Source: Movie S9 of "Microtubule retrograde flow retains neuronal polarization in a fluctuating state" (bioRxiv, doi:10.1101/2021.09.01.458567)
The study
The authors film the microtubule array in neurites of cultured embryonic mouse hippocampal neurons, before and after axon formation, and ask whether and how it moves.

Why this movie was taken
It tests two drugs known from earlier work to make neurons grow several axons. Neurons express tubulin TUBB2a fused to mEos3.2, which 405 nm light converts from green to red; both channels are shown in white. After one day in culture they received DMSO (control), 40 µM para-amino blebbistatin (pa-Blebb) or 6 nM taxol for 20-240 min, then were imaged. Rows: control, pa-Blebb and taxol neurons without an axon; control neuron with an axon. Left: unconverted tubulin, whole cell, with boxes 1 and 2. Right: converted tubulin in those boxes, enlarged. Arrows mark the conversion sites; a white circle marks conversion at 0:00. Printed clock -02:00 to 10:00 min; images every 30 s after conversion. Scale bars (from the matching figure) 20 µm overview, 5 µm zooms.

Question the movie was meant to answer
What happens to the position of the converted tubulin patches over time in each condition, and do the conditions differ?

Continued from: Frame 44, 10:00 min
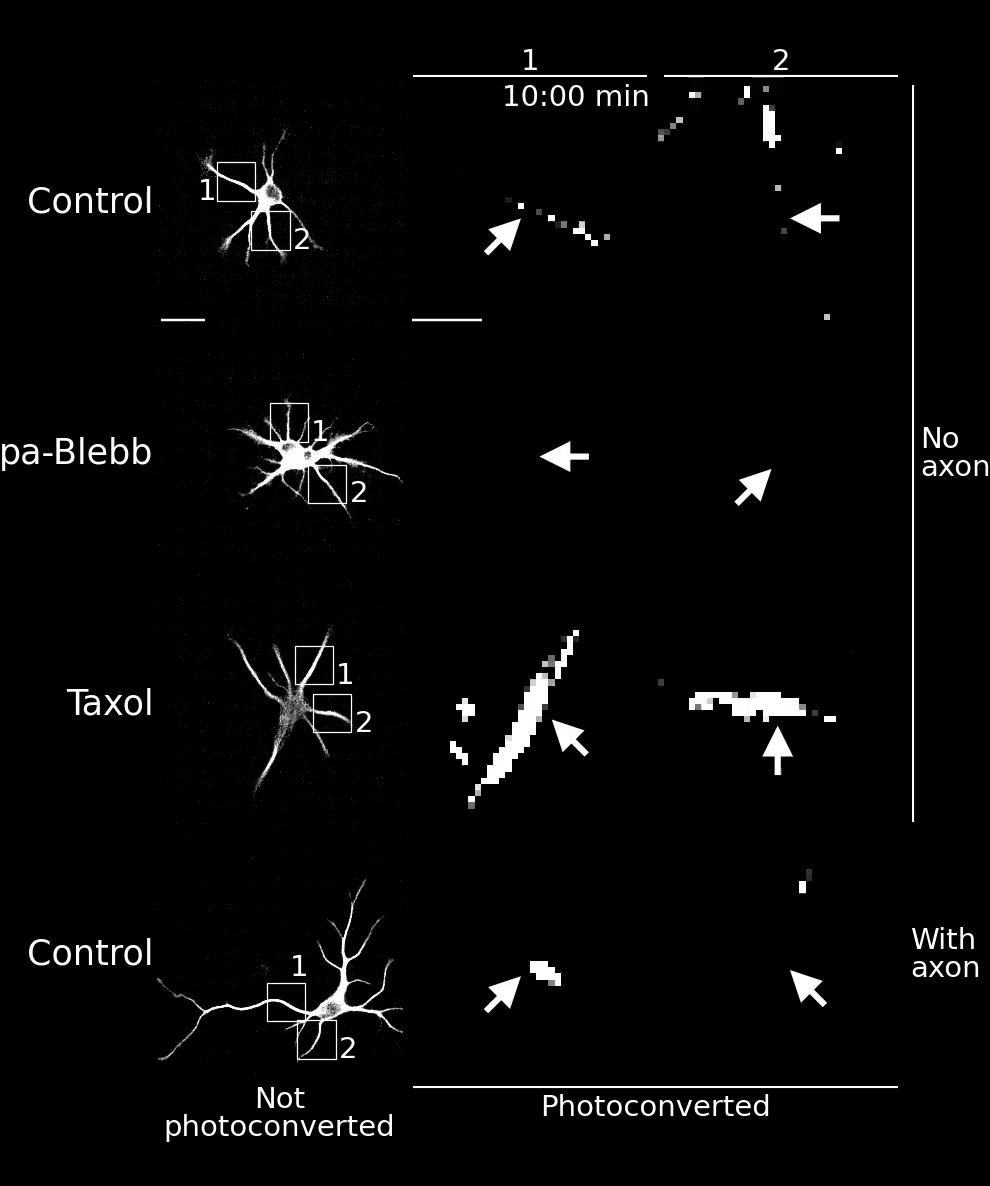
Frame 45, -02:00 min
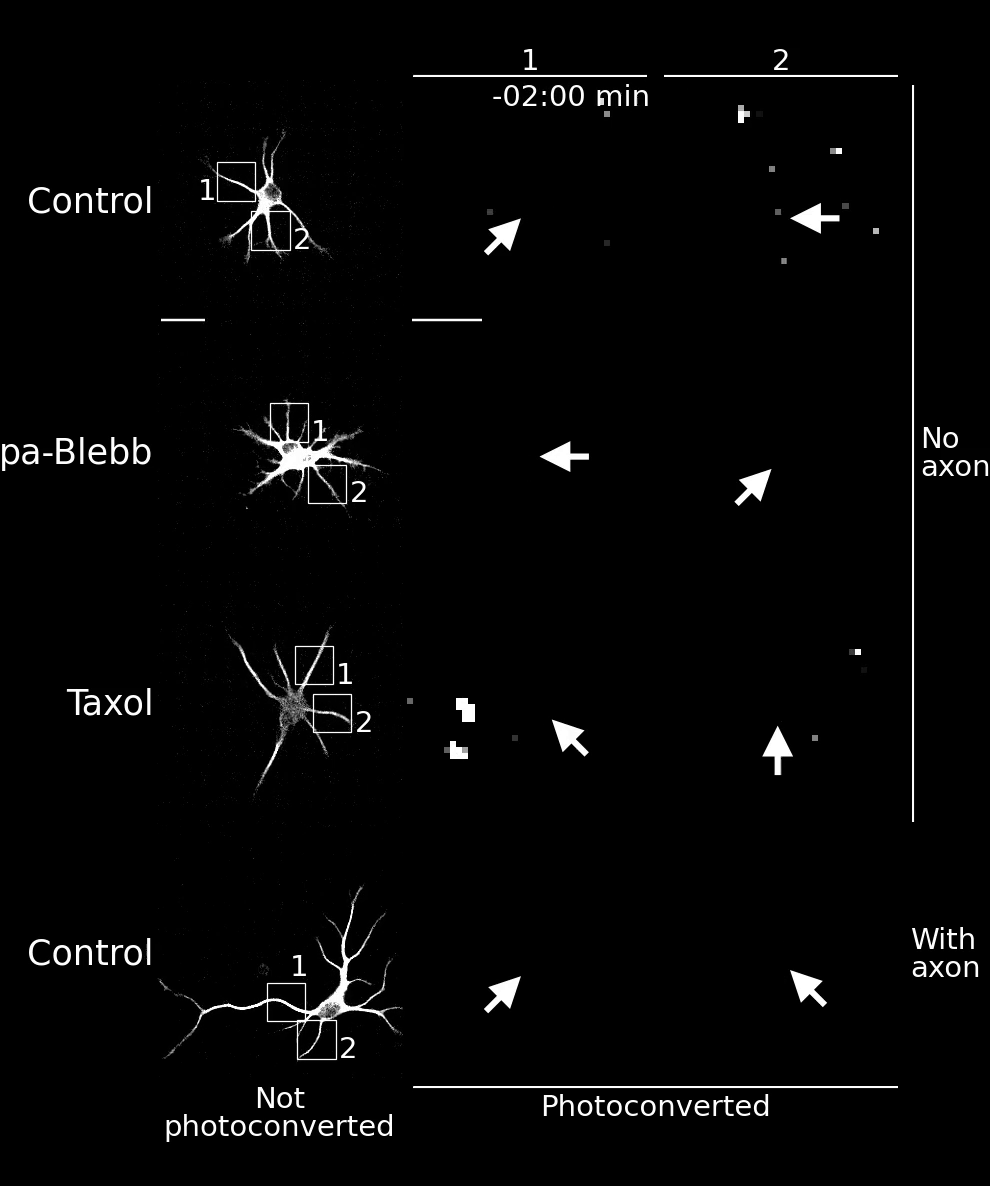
The neurons have not reversed anything: the movie has looped to its start, before any tubulin was marked. The empty baseline confirms that the somaward minor-neurite patch, the axon patch and both long taxol patches come from converted TUBB2a. The two spots beside taxol patch 1 stay almost in place from -02:00 to 10:00, so that field probably drifted little and the patch's lengthening is not drift.

In unpolarised control neurite 2, bright background already lies near the somaward end of the box, but the displaced bulk has no counterpart at baseline and remains credible.

One unsampled pa-Blebb neurite, next to sampled neurite 2, reaches roughly 7-10 µm farther at 10:00 than here, ending at the edge of the imaged field, so its full growth may be larger. Inhibiting myosin II may have released its tip, which actomyosin can restrain, but ordinary outgrowth could look the same, and this says nothing about whether its microtubule array moved.

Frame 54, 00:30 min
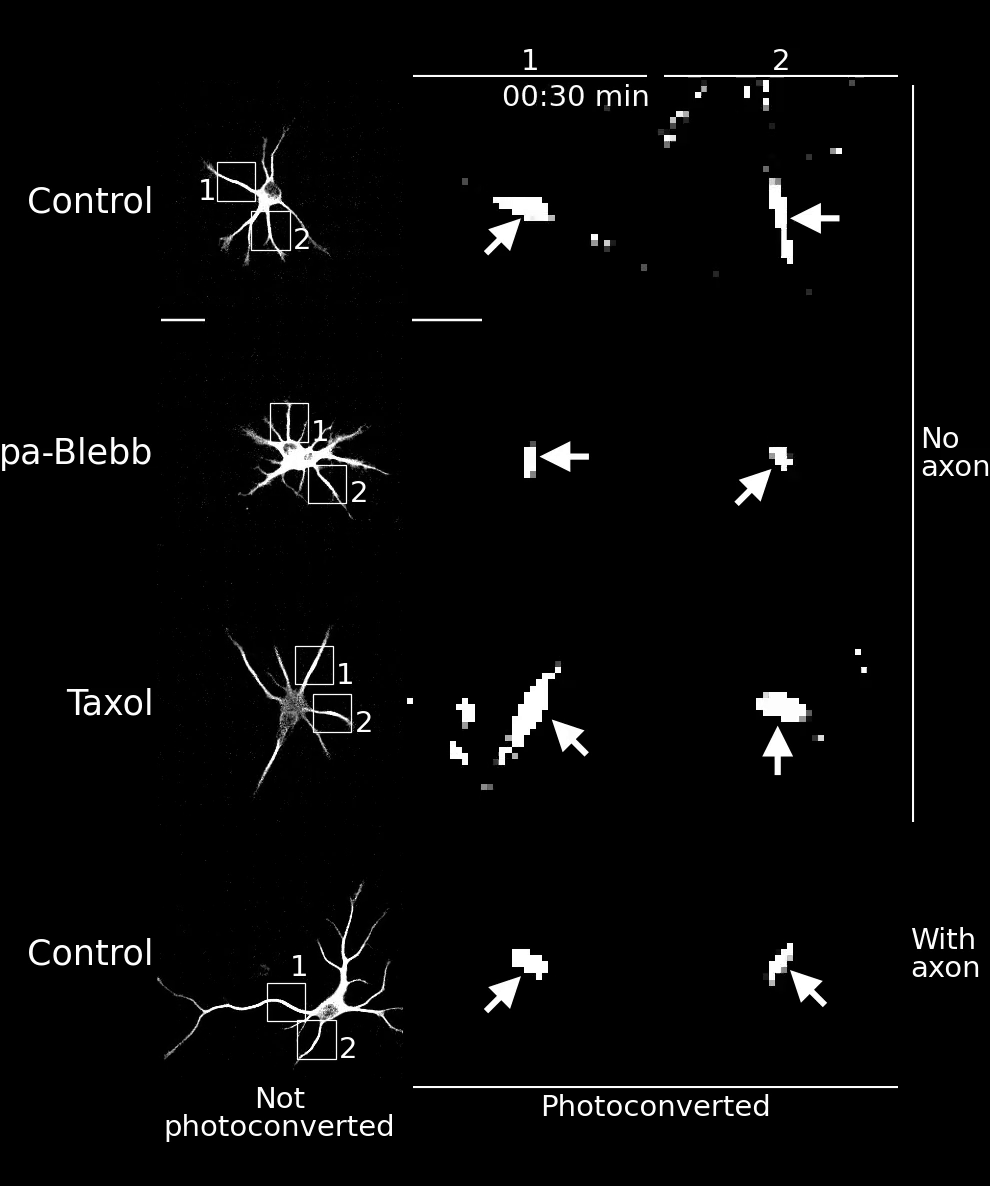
Converted TUBB2a again sits as compact patches beside all eight arrows. This is the movie's second pass, so the neurons have done nothing new, but the known outcome gives these starting patches more meaning.

In the polarised neuron, the axon and minor-neurite arrays begin with patches of similar length, each roughly 3 µm. Initial patch length therefore cannot explain why the minor-neurite array went on to travel about 6 µm somaward in the first pass while the axon array crept only about 1.4 µm, which strengthens the case for local regulation of transport within one cell.

Taxol patch 1 already has thin strands at both ends after 30 s, so part of its later two-way shape was there from the start, through a graded conversion edge or very early spread. Only lengthening beyond these strands counts as redistribution.

The pa-Blebb patches are not much smaller than the minor-neurite one, so size alone may not explain their early loss. Faster turnover is possible, but saturated display hides how much tubulin each began with.

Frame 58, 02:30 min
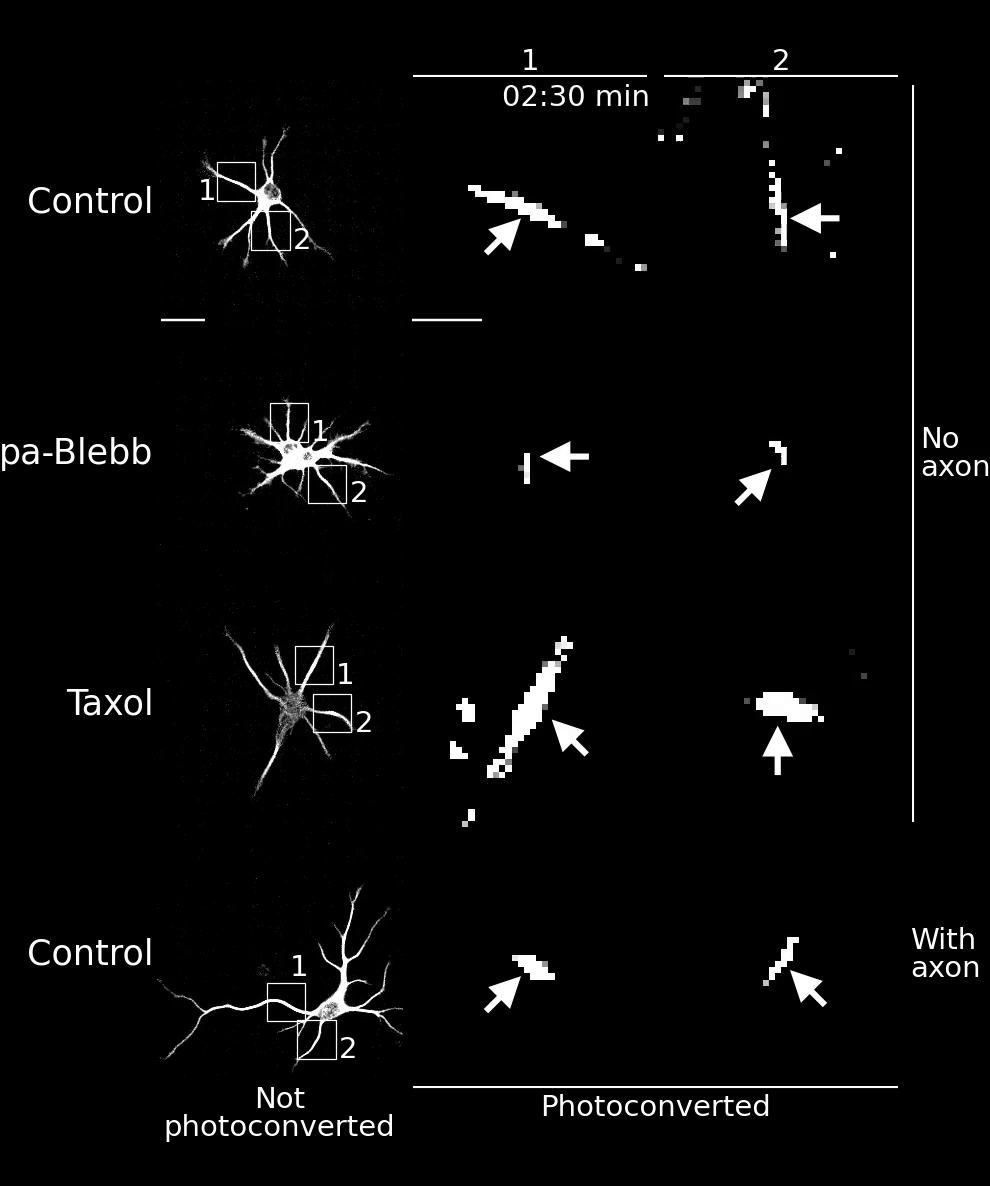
The neurons spread their marked microtubule arrays before any array clearly travels as a unit. This replays the first pass. Taxol array 1 lengthens beyond its starting strands by nearly 2 µm tipward and 1 µm somaward around a fixed core, so it really redistributes, probably as some microtubules slide past others that stay. A faint tubulin cluster beyond its somaward end also shifts about 2-2.5 µm toward the soma; it may be a sliding fragment, though its intermittent detection leaves background possible. Taxol array 2 extends about 1 µm tipward, so its later somaward extension is not simply the same spread continuing.

In unpolarised control neurite 2, the tip-side end withdraws about 1 µm, while the flickering somaward end makes early transport uncertain. Control neurite 1 spreads both ways, mainly tipward.

The axon, minor-neurite and pa-Blebb patches thin, with end shifts of only about one pixel. The axon and minor-neurite difference in transport has therefore not yet become resolvable.

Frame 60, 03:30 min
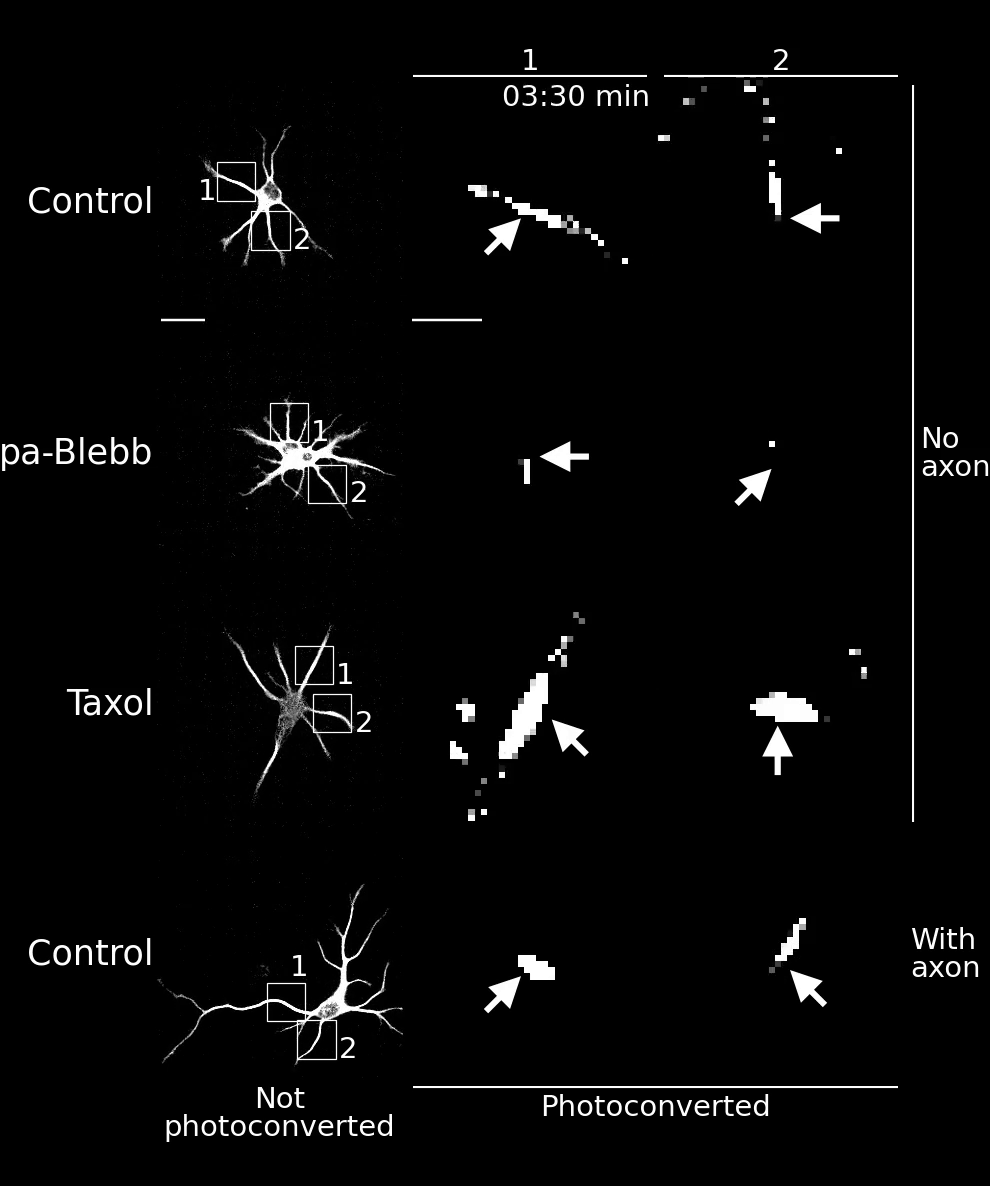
The polarised neuron begins carrying its minor-neurite array somaward. Over one minute the marked patch's front advances about 1.4 µm and its rear about 1 µm, stepwise in the same direction. That outpaces the roughly 0.6 µm/min average of the full run, so the motion is probably uneven. The axon array's soma-side end stays fixed.

Unpolarised control neurite 2 is less conclusive: its rear withdraws about 2 µm without a clear advance in front, so loss of polymer could contribute alongside sliding. Neurite 1 thins its core and places faint tubulin somaward, while some remains tipward.

Taxol core 1 moves about 0.6 µm somaward as sparse tubulin appears tipward, again more dispersal than unified transport. The faint cluster beyond its somaward end shifts back and forth, weakening my sliding-fragment suggestion. Taxol array 2 moves only about one pixel.

The pa-Blebb arrays lose most of their signal. Patch 2 splits at 03:00, its larger part reaching about 1 µm somaward of the 02:30 position, and only a trace remains there at 03:30; patch 1 hardly moves in this minute. With myosin II inhibited, one array therefore probably moves briefly, but the trace is too faint to be sure.

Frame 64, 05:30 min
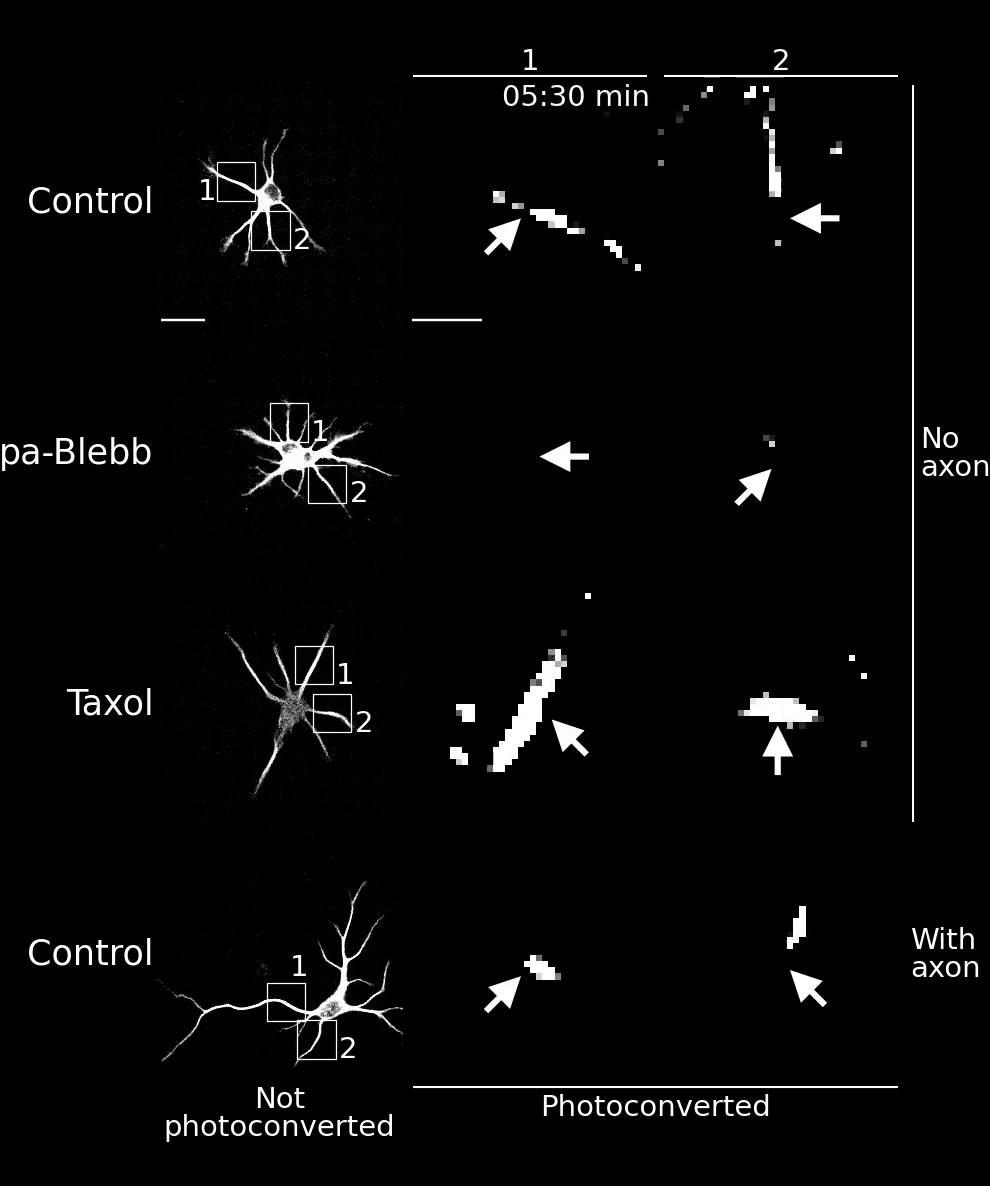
The polarised neuron keeps carrying its minor-neurite array somaward, but not smoothly. The array pauses until 04:00, then creeps, so its front gains about 1 µm in two minutes while its rear withdraws further, probably because polymer turnover or bleaching adds to transport. The axon array stays within about a pixel, so the contrast inside this cell is now resolvable.

In unpolarised control neurite 2, the rear withdraws about 1.5 µm, mostly after 04:30. The strand ahead of it fills in only at 05:30, which is weak evidence for advance. The core of neurite 1 shifts up to 1 µm somaward.

Taxol array 1 lengthens at both ends by 04:00, then holds. Its tipward growth joins tubulin already displaced there, so gradual redistribution or threshold crossing fits better than steady two-way spread. Taxol array 2's core hardly moves, while its soma-side end gains nearly 1 µm at 05:30.

pa-Blebb patch 1 fades below detection by 04:30, leaving one very faint point at 05:00, about 0.9 µm farther somaward than at 04:00. The trace of patch 2 recurs almost every 30 s near one place, about 1.3 µm somaward of its start, so it is probably converted tubulin that has stalled rather than noise.

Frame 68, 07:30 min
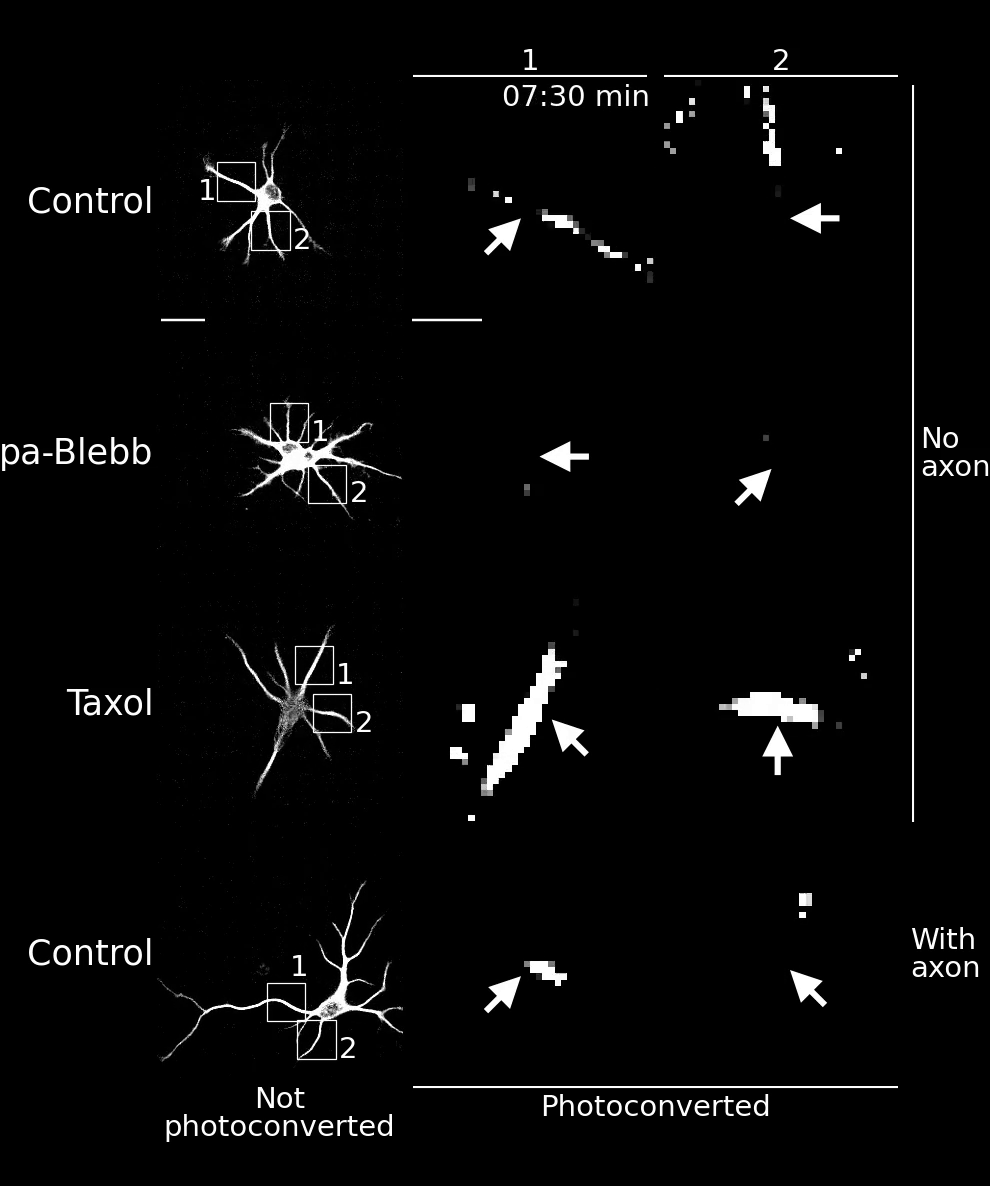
The polarised neuron keeps carrying its minor-neurite array somaward at an average of roughly 0.5 µm/min. The front advances about 1 µm in two small steps, by 06:00 and by 07:00. The rear disappears abruptly at 06:30 but partly returns at 07:00, so the first pass's 2 µm rear withdrawal includes flickering detection; the front measures transport better. The neurite's tip withdraws at least 2 µm over the same two minutes, so some shortening accompanies this stretch of movement. The axon array again stays within about a pixel.

In unpolarised control neurite 2, the rear withdraws about 2 µm, mostly after 06:30, while the strand ahead fills in. This strengthens the case for sliding, despite background there. Neurite 1's core creeps under 1 µm somaward, and tubulin bridges the gap ahead.

Both taxol arrays extend somaward by about 1.5-2 µm, so array 1 did not simply hold after 04:00. Their tip-side ends gain nothing lasting; array 1's tipward strand at 06:30 is transient. Probably some microtubules slide past a retained core, though local reincorporation could contribute.

The pa-Blebb traces are faint but lie along their neurites. Array 2's stays near its stalled position until 06:30, and array 1's reappears at 07:00 and 07:30, about 2 µm somaward of its start, which suggests slow movement despite myosin II inhibition.

